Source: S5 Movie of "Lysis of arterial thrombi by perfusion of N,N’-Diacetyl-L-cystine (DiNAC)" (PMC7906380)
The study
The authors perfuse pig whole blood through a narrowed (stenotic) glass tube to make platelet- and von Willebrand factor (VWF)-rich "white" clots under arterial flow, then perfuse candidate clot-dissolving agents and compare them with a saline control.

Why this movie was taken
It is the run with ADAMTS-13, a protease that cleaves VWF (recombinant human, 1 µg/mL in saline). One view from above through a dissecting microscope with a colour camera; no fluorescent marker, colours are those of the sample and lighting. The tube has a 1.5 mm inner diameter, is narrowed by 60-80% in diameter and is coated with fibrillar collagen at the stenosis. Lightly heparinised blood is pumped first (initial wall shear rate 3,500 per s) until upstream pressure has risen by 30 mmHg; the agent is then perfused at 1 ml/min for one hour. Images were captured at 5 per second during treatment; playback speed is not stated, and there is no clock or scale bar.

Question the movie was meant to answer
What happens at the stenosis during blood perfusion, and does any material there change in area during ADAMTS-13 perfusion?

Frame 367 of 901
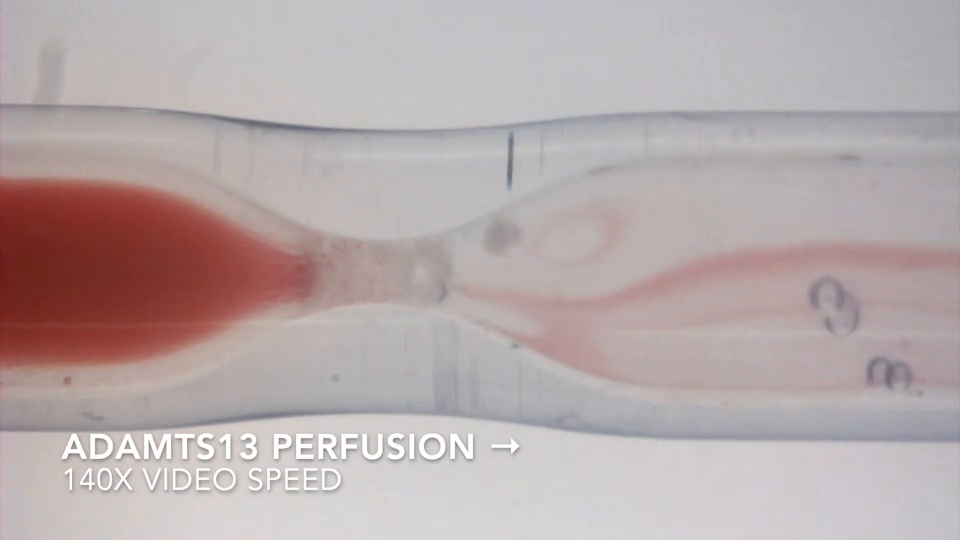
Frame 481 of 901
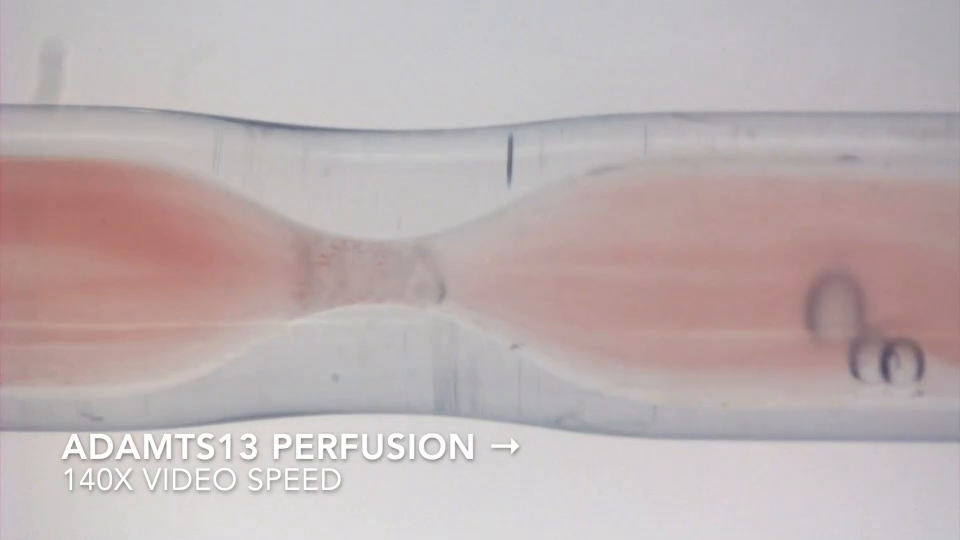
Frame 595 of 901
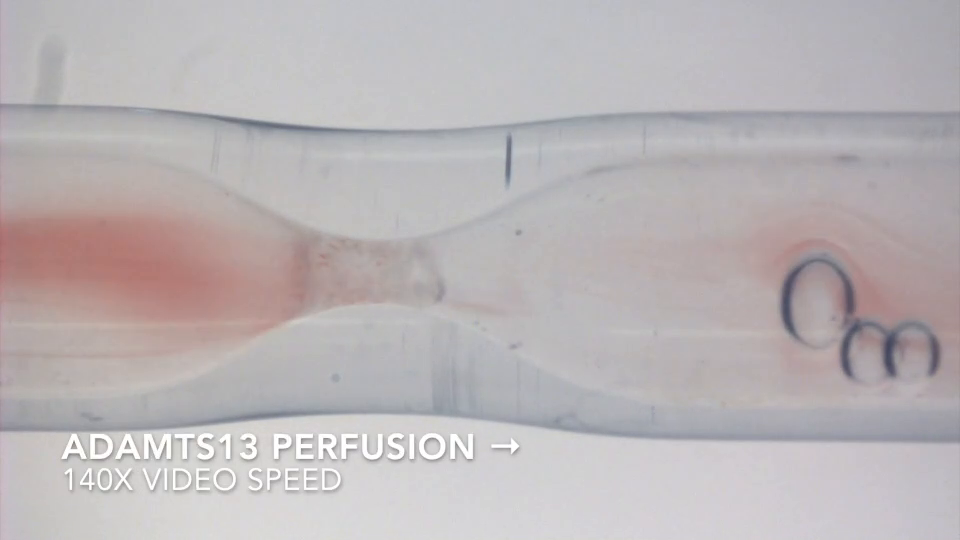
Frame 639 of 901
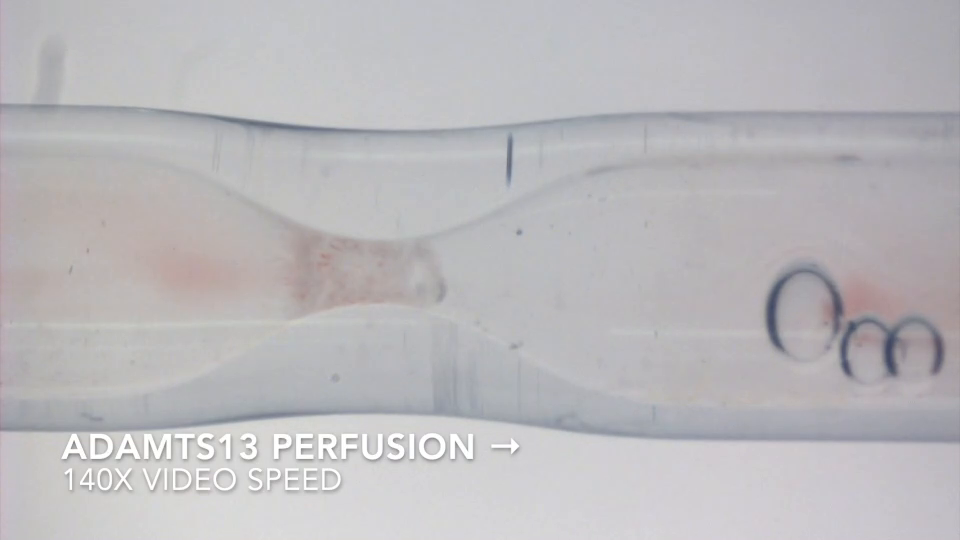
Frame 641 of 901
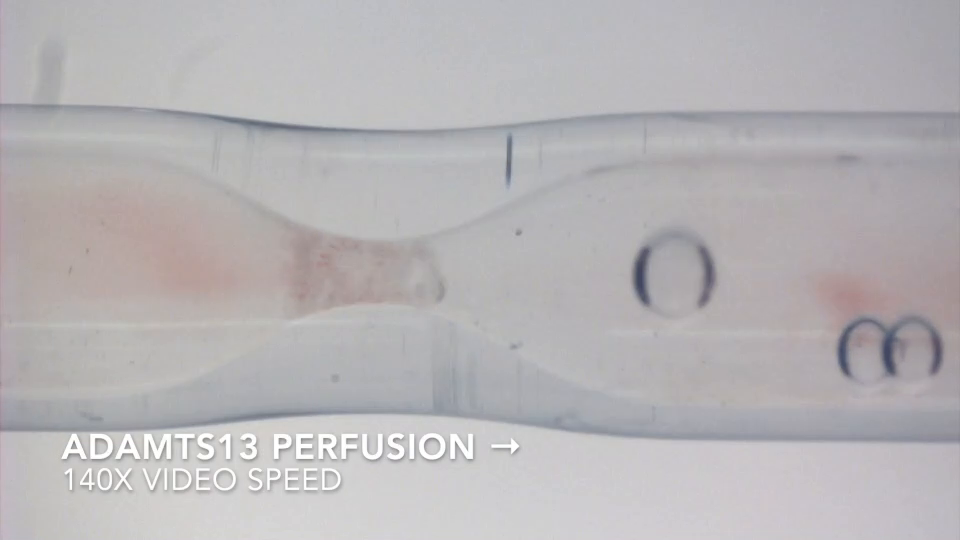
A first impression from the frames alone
The pale clot seems to become redder late in the run, as if it filters red cells from dilute flow. Seen: around frames 361-412 the clot body looks grey-beige and mottled. After the stirred-up upstream red cells pass (about 463-618) it looks pinker, with fine red flecks, and stays so to frame 901, although fluid on both sides is then much clearer. The tip stays paler. The summary says only that the body stayed reddish; the sheets suggest it gained red cells. Inference: a porous platelet clot may act as a depth filter, trapping cells in its upstream part and sparing the tip. Its composition and permeability could then change during 'treatment' while its outline does not. Alternatives are a drift in camera colour balance, red cells lying above or below the clot, or clearer fluid revealing older trapped cells.

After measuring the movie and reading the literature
The clot fades but looks redder by contrast
The clot does not become redder late in the run: in this one movie its red signal falls in all 32 parts measured while the surrounding blood clears even more, so red specks that were already present stand out.

A platelet clot grown under fast flow is porous, and the first reader suggested it strains red cells from the dilute stream, turning pinker after frame 463. The decisive tests of filtering, sections and cell-free perfusion, cannot be run from a movie. What can be tested is whether the clot gains redness, and it does not.

In this one movie, the red/green index falls in 32 of 32 body tiles from frames 361-413 to 825-879, and also in 32 of 32 by 639-721. The upstream half drops from 55.6 to 26.9 units (1000 x log10 R/G) and the downstream half from 32.5 to 19.5. Raw red minus green falls from 20.3 to 8.9. The background drifts slightly away from red, so colour drift did not add pinkness. The tip is paler, as stated.

The look is explained by the surroundings. Early, upstream fluid is far redder than the clot (76 against 20); late, it is less red (3.9 against 8.9). The clot becomes the reddest thing left.

One measurement goes against this. Choosing specks without favouring early or late frames, their local contrast rises from 13.0 to 17.3, in 7 of 10, and two near the upstream face rise strongly. Yet all 10 were visible early, and all 10 lose absolute redness. Clearing haze or compression may sharpen them; I did not separate these, so slight local catching remains possible.

Passing red cells add a reversible tint. At matched upstream redness the body is flat from 541 to 901. Injected gains show that 10-15 units would have reversed the trends, whereas a few units could hide.

Clots also lose redness in 3 of 3 other measured movies, PBS, tPA and abciximab, with upturns of about 1 unit late in two. This is one movie per agent, so only direction is comparable. The NAC clot browns and was not measured; the DiNAC movies were not opened.

The paper quantifies area alone; its Fig 4B shows the faint speckled end state without comment. The nearest paper I opened reports red-cell-rich regions in clots grown at 3500 per s, and a review calls such clots porous with few red cells. Patchy retained red cells are ordinary.

Seen: falling redness, persisting specks, clearing fluid. Inferred: the specks are red cells trapped during formation or the change to agent. Their depth, timing and any role of ADAMTS-13 are untested. I reject the filter reading as a finding and leave about 8% for a small, local gain.

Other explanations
1. Depth filtering with net gain of red cells. For: residual 20-27 mOD in nearly clear fluid, graded from upstream to tip; speck contrast rises in 7 of 10, most near the upstream face. Against: 32 of 32 tiles and 10 of 10 specks lose absolute redness; no gain at matched upstream level from 541 on. The gradient would equally follow from trapping during clot formation. About 0.08, and only as a small or local gain.
2. Colour-balance drift. Against: background drifts about 5 mOD away from red and raw R-G falls. It may make the surround look bluer. About 0.02 as the main cause.
3. Cells passing above or below the clot. For: body redness follows upstream level, with brief reversible rises near 689 and 885. Explains early excess and blips, not a lasting gain. Part of the best explanation.
4. An ADAMTS-13 effect on composition. Against: same direction in 3 of 3 other measured movies, PBS included. One run per agent, so sizes cannot be compared. About 0.02.

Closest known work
PMC13453558, arterial shear and whole-blood clots (opened by keyword) is nearest: clots at 3500/s contain red-cell-rich as well as platelet- and fibrin-rich regions. Same: patchy red cells in high-shear clots. Differs: microfluidic, no later dilute perfusion.
PMC6863762, Occlusive thrombosis in arteries (opened by keyword): white clots have few red cells and are more porous than coagulation clots. Same clot type; no colour over time.
PMC8450046, Global Thrombosis Test (opened by keyword): histology of a white clot with few red cells. Other device, no time course.
PMC7906380 (source, opened): same movie; area only; stills show the speckle.
PMC11936424, clot permeability and platelet flux (not opened; title and opening): a platelet transport model.
Left as new: nothing worth claiming; the fading clot is ordinary washout around retained specks. Five searches (22, 23, 25, 26, 32) showed no title or opening on a white clot reddening by filtering dilute blood.

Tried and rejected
Background-normalised crops for new flecks: main ones already visible at 335-361. First fleck test crashed on a frame not on disk and was rerun; that version chose specks by late or early look, which biases it, so it was replaced by an even-handed choice. That corrected my first view: the contrast rise is not only selection bias. Fixed regions in other movies were replaced by registered ones. Colour drift, uniform dimming, repeated frames (none under 0.2 grey levels) and clipping (PBS clipped in blue only, which the index does not use) were checked; none adds redness. A check cropped too high and was not measured. NAC was not measured because its clot browns, which breaks a red/green index.

